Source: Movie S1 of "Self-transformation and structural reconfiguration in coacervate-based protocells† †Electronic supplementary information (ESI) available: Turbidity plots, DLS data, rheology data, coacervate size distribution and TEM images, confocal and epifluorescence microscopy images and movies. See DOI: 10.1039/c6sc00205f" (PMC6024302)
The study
The authors make cell-free micro-droplets from a cationic polymer (PDDA) and a small dipeptide (FMOC-AA) at pH 8.5, change the pH, and follow the structure of the droplets by microscopy. No living cells are involved.

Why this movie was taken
It belongs to the experiments on raising the pH again. PDDA (100 kDa)/FMOC-AA (1:1) droplets were first acidified slowly with glucono-δ-lactone for about 20-30 min, giving aster-like structures: a core with dipeptide fibres around it. Sodium hydroxide (about 20 mM) was then added to the capillary slide, where it spreads as a gradient; its direction in this view is not stated. Blue is Hoechst 33258, a dye that binds peptide fibres and is also taken up by droplets. Single panel, widefield epifluorescence; the last frame looks like transmitted light of the same field. Scale bar label is tiny, apparently 31 µm. 42 frames; frame interval not given.

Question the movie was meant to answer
What, if anything, happens to the aster-like structures when sodium hydroxide reaches them, how quickly, and where in the field?

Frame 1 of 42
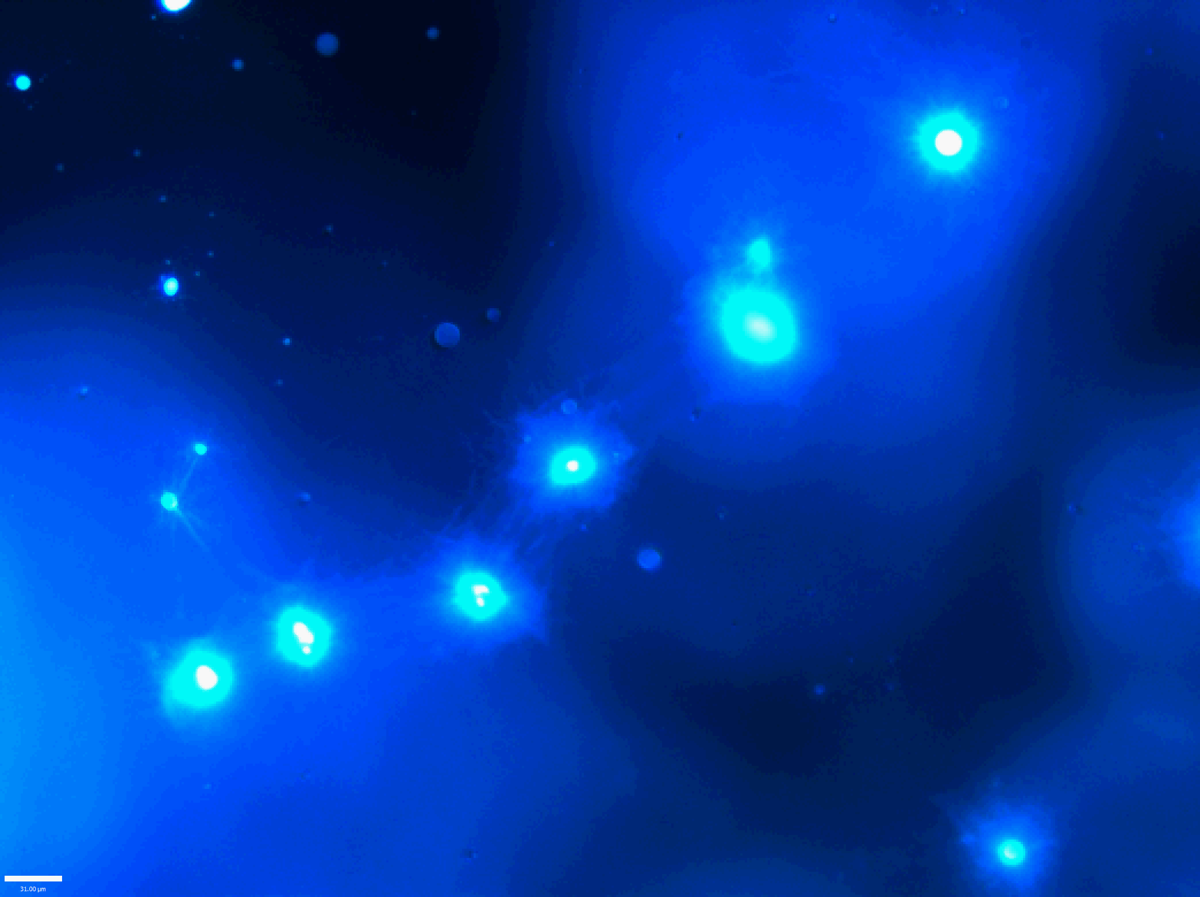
The system is a population of cell-free protocells. At pH 8.5 the polycation PDDA, whose charge hardly depends on pH, pairs with the deprotonated carboxylate of FMOC-AA, and the two separate from water as liquid coacervate droplets. As glucono-δ-lactone hydrolyses and slowly releases acid, the carboxylates become protonated and bind PDDA less strongly. FMOC-dipeptides are known to then stack through their aromatic groups and hydrogen bonds into fibres. Hydroxide should recharge the dipeptide, so the experiment asks whether the fibres dissolve, and whether droplets re-form.

The dipeptide is now largely in the acidified, assembled state. Several asters hold intense Hoechst-stained cores, with fine fibres radiating into a fringe up to roughly 60-70 µm across. Fibres appear to run between neighbouring asters in the central chain, and one clearly joins two small bodies beside it. Some cores contain two or three bright spots, perhaps from merged droplets or several nucleation sites. A few round, dim bodies about 10-15 µm wide show no fibres and are probably droplets that have not converted, so the population is mixed. Core brightness is saturated and the broad haze is probably out-of-focus fluorescence, so fibre loss will be the safer readout. Nothing yet shows that hydroxide has arrived.

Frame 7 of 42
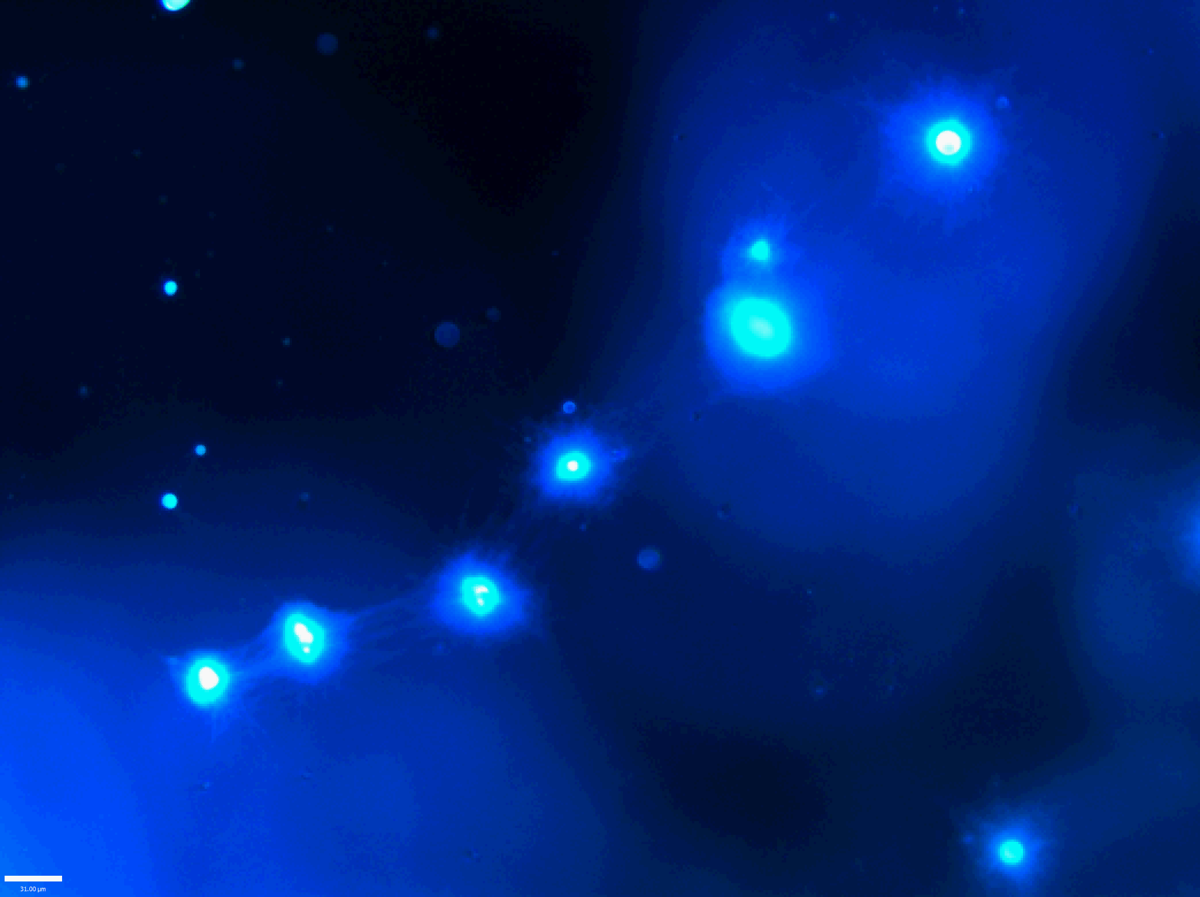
The thinnest dipeptide fibres are being lost first, which fits hydroxide reaching the left side of the field. Recharged FMOC-AA carboxylates would repel one another and become more soluble, so fibres come apart. The strands joining and trailing from the two small bodies thin by frames 3-4 and are almost gone by frame 7, while both bodies persist as smooth, round spots. A third small body above them sheds its short fringe and becomes a smooth oval, perhaps because freed dipeptide is pairing with PDDA again as a liquid.

The large asters respond less. The central one loses up to about 8 µm of outer fringe, on its far side as much as on the side facing the small bodies, so this aster alone gives no direction. The fibre bridge between the lower-left pair remains and stands out better as the haze fades. Bleaching probably contributes to the general dimming, but would not easily erase one set of fibres and spare others. The small body nearest the upper-left corner is already dimming strongly, so hydroxide may be entering from there, although thin fibres and small bodies would also respond first under uniform exposure.

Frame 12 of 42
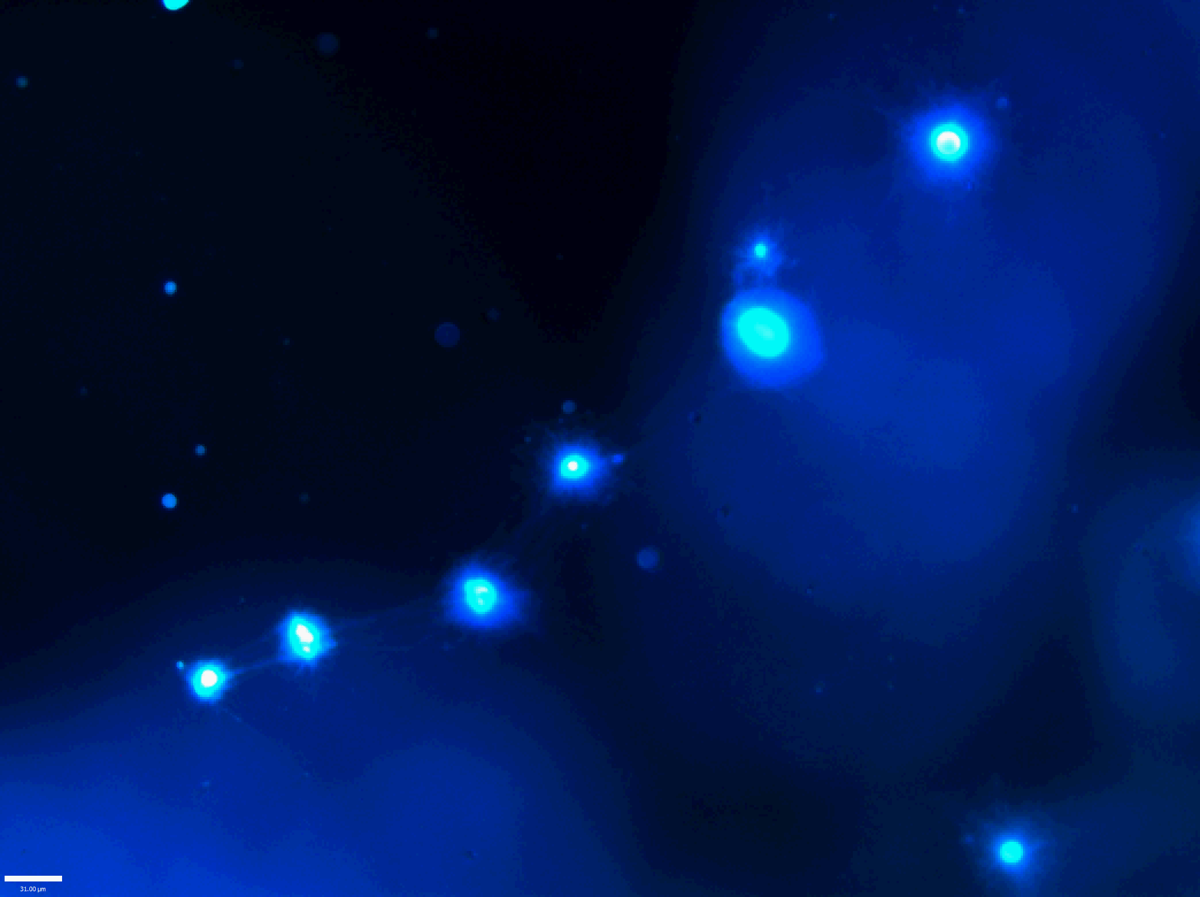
Fibre loss has now reached the asters of the chain, which fits continuing recharging of FMOC-AA by hydroxide. The fringe of the lower-left pair shrinks steadily until short stubs remain around bright cores, and the broad bridge between them thins to a narrow strand. Bundled fibres probably last longer because fewer of their dipeptides face the solution. Small compact spots beside the leftmost and central asters become distinct, perhaps droplets condensing from freed dipeptide and PDDA, or older bodies uncovered as the fringe fades.

The largest body loses its diffuse halo and shows as a smooth disc around a bright off-centre core, and it has begun to shift sideways by about 4 µm. A smooth disc like this could be a liquid shell, but also the blur of a body lying outside the focal plane, so its structure is not yet known.

The small left-hand bodies lose almost half their Hoechst signal with little shrinking, whereas the droplets that never had fibres lose about a fifth. Bleaching alone should dim both alike, so the small bodies are probably losing dye-binding dipeptide assemblies inside. The upper-right core dims on one side first, leaving a brighter crescent. This aster and the lower-right one keep more of their fringes, modestly supporting entry from the left.

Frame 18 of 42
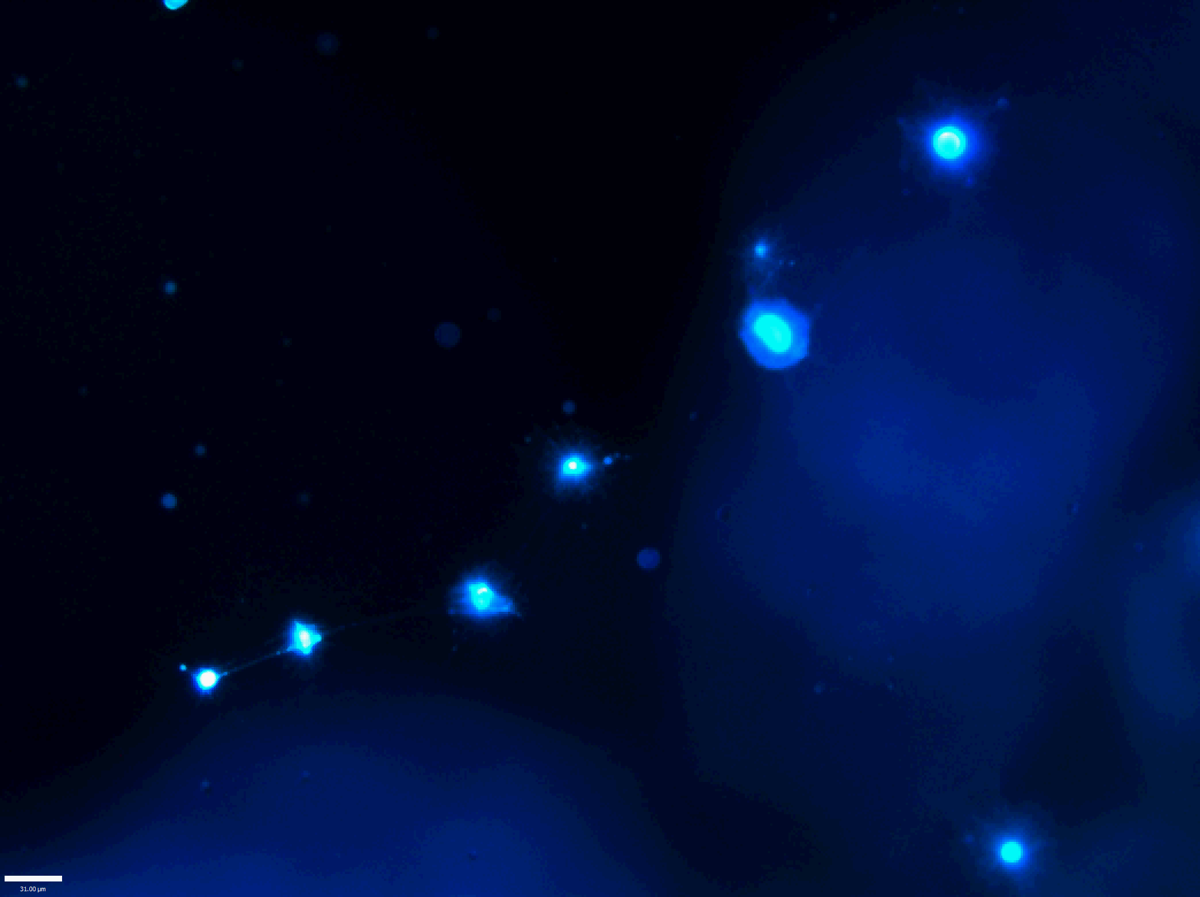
Dipeptide assemblies keep losing material, with no abrupt collapse. The lower-left pair now has almost no fringe, and the bridge between its cores is a taut, thin strand that still holds, so the most bundled fibres outlast the free ones. Minute spots now lie beside the central aster and the small aster above the largest body; they may be fibre fragments or tiny droplets condensing from released FMOC-AA and PDDA. The largest spot in the row beside the central aster becomes rounder and slides several micrometres toward that aster's core, perhaps drawn in by fibres retracting as they dissolve.

The largest body is also moving: it shifts about 6 µm sideways while its disc narrows from roughly 55 to 37 µm and its outline turns slightly angular. The large cores around it stay within about 1 µm. This weakens a liquid-shell reading. A body that had been held off the focal plane by fibres, now released and drifting toward focus, would show both the movement and the shrinking disc, although real loss of material probably adds to it.

The small left-hand bodies lose about half their Hoechst signal at nearly constant size, while droplets that never had fibres barely change. This again suggests loss of the dye-binding assemblies within them rather than bleaching. The upper-right and lower-right asters keep their fringes, still compatible with later exposure there.

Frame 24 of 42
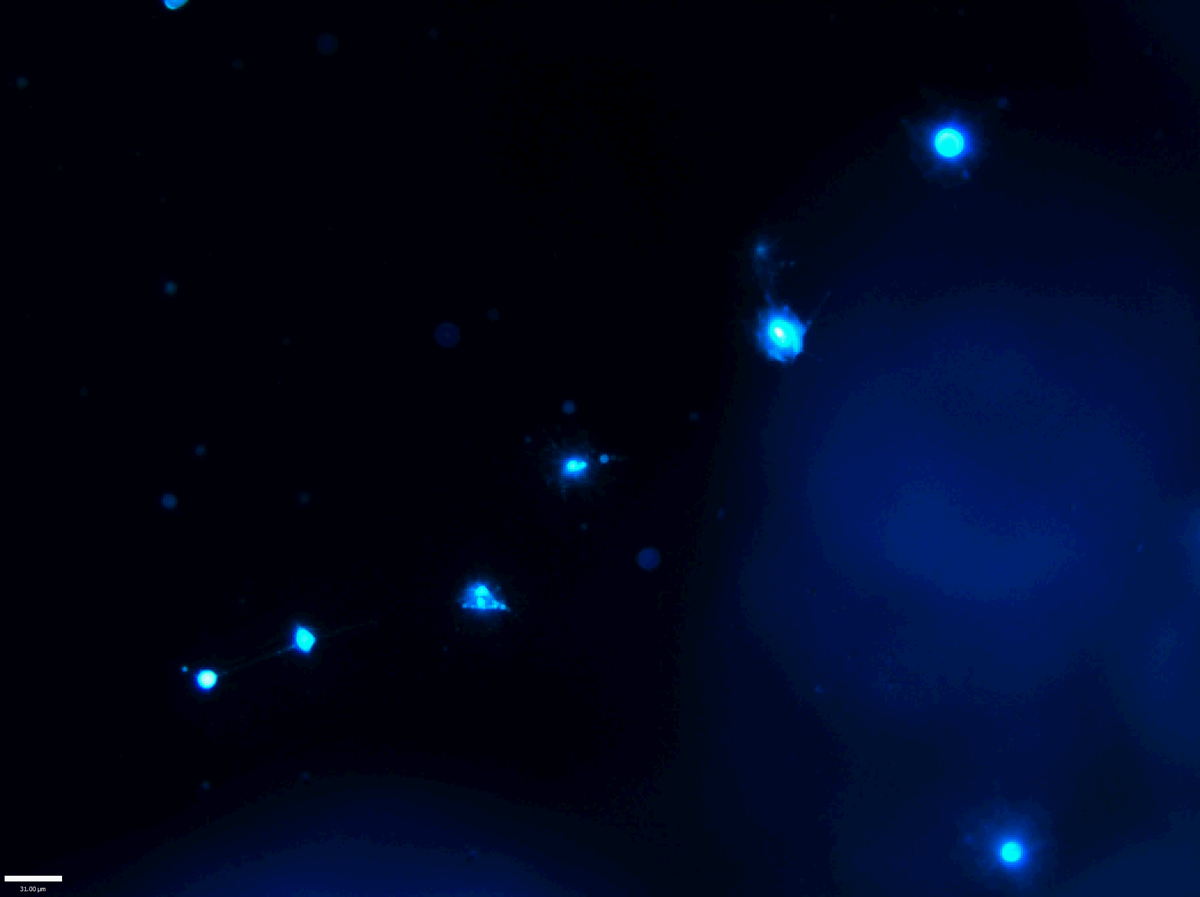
The dipeptide assemblies are now breaking up into compact bodies. The largest one narrows from about 37 to 25 µm and reveals a ragged, fibrous interior with bright spots and a thin fibre projecting from it. It also shifts another 5 µm, and its peak Hoechst signal rises sharply from about frame 20 while nearly every other core dims. Shell loss would not brighten it, so this aster is most probably drifting into focus, and the smooth disc seen before was mainly blur around a body that was fibrous all along.

Along the chain, the leftmost core is now nearly round and its neighbour smooth and lens-shaped, while the strand between them fades. The angular aster next in line gathers bright beads along the straight fibre bundle at its base, and the bead at its far left end slides inward along that line. The largest spot beside the central aster rounds up and brightens while the minute ones behind it fade to a short tail. Liquid condensing along, and beading up on, a dissolving bundle would look like this as recharged FMOC-AA pairs with PDDA again, but no fusion is resolved, so compact fibre remnants remain possible.

The upper-right aster is now losing its fringe around a round core, whereas the lower-right one keeps more fibres. With the haze also receding toward the lower right, entry from the upper left gains support.

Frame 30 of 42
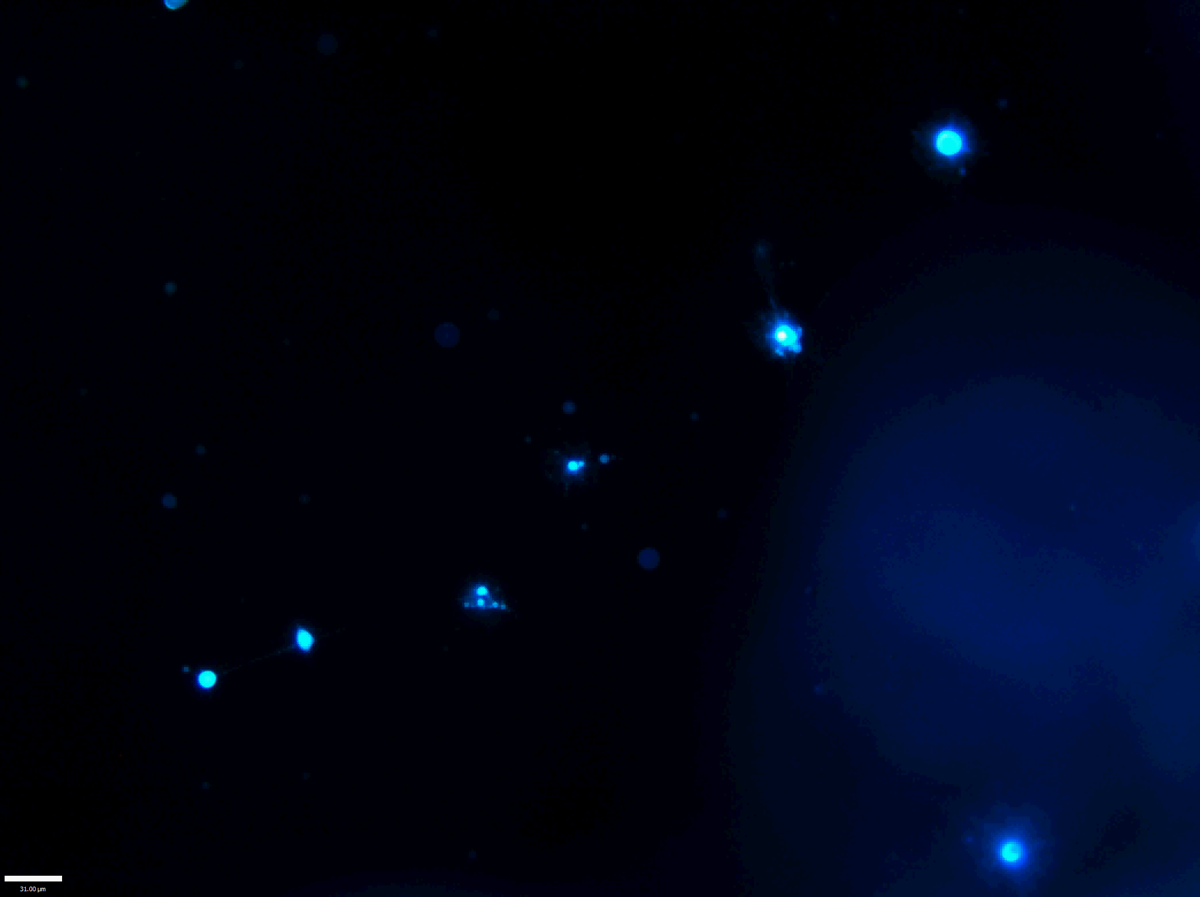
The remaining dipeptide assemblies are turning into rounded bodies, which strengthens the case for a return to liquid. As FMOC-AA recharges, it can pair with PDDA again, and surface tension would then pull the material round. The angular aster in the chain now resolves into two round spots a few micrometres wide above a row of smaller ones. The lens-shaped core softens toward an oval, and the central aster becomes a round spot with a smaller one against it. The spots stay separate, and without visible fusion their liquidity is still inferred.

The largest body gradually sheds its ragged fibres and the thin projecting one, leaving a round core with small beads along one side. Its strand to the fading small aster survives, as does a trace of the strand between the lower-left cores, so bundles still go last.

The lower-right aster keeps the widest fringe while haze recedes toward it, continuing the upper-left to lower-right trend, although fading out-of-focus material and bleaching could contribute.

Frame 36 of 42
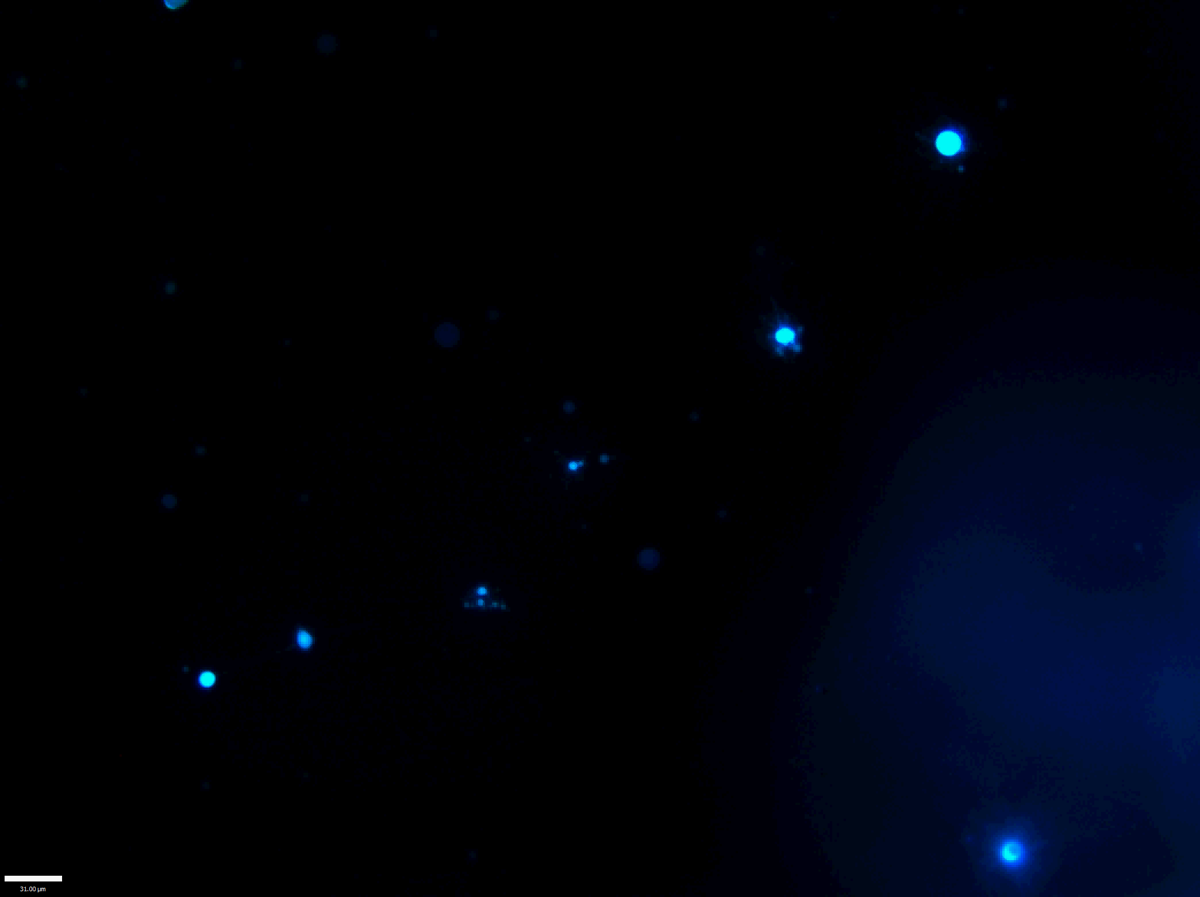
The connecting fibres are dissolving down to faint remnants, leaving mostly compact bodies, as expected if hydroxide keeps recharging FMOC-AA. The strand between the lower-left cores fades almost to the background, leaving short stubs at both ends and at most a faint trace between them, and the strand from the largest body fades along with the small aster at its far end. This fits bundles being the slowest to come apart.

The largest body's core changes from a spot-marked mass to an even-looking oval, which could mean that assembled dipeptide is mixing back into a PDDA-rich liquid. The upper-right core also looks even, with almost no fringe, but it showed a brighter rim up to about frame 33 and its signal now sits where the display cannot separate levels. Neither even core is therefore good evidence for mixing. Against free liquid flow, the beads beside the largest core and the row in the chain neither fuse nor move; they may be pinned to the glass or held by residual fibres.

The lower-right aster still has a fringe and its core is becoming uneven, and haze keeps retreating toward it, so the upper-left to lower-right trend continues. The smaller chain bodies dim in place faster than the droplets that never had fibres, so loss of dye-binding assemblies, not bleaching alone, probably reaches them now.

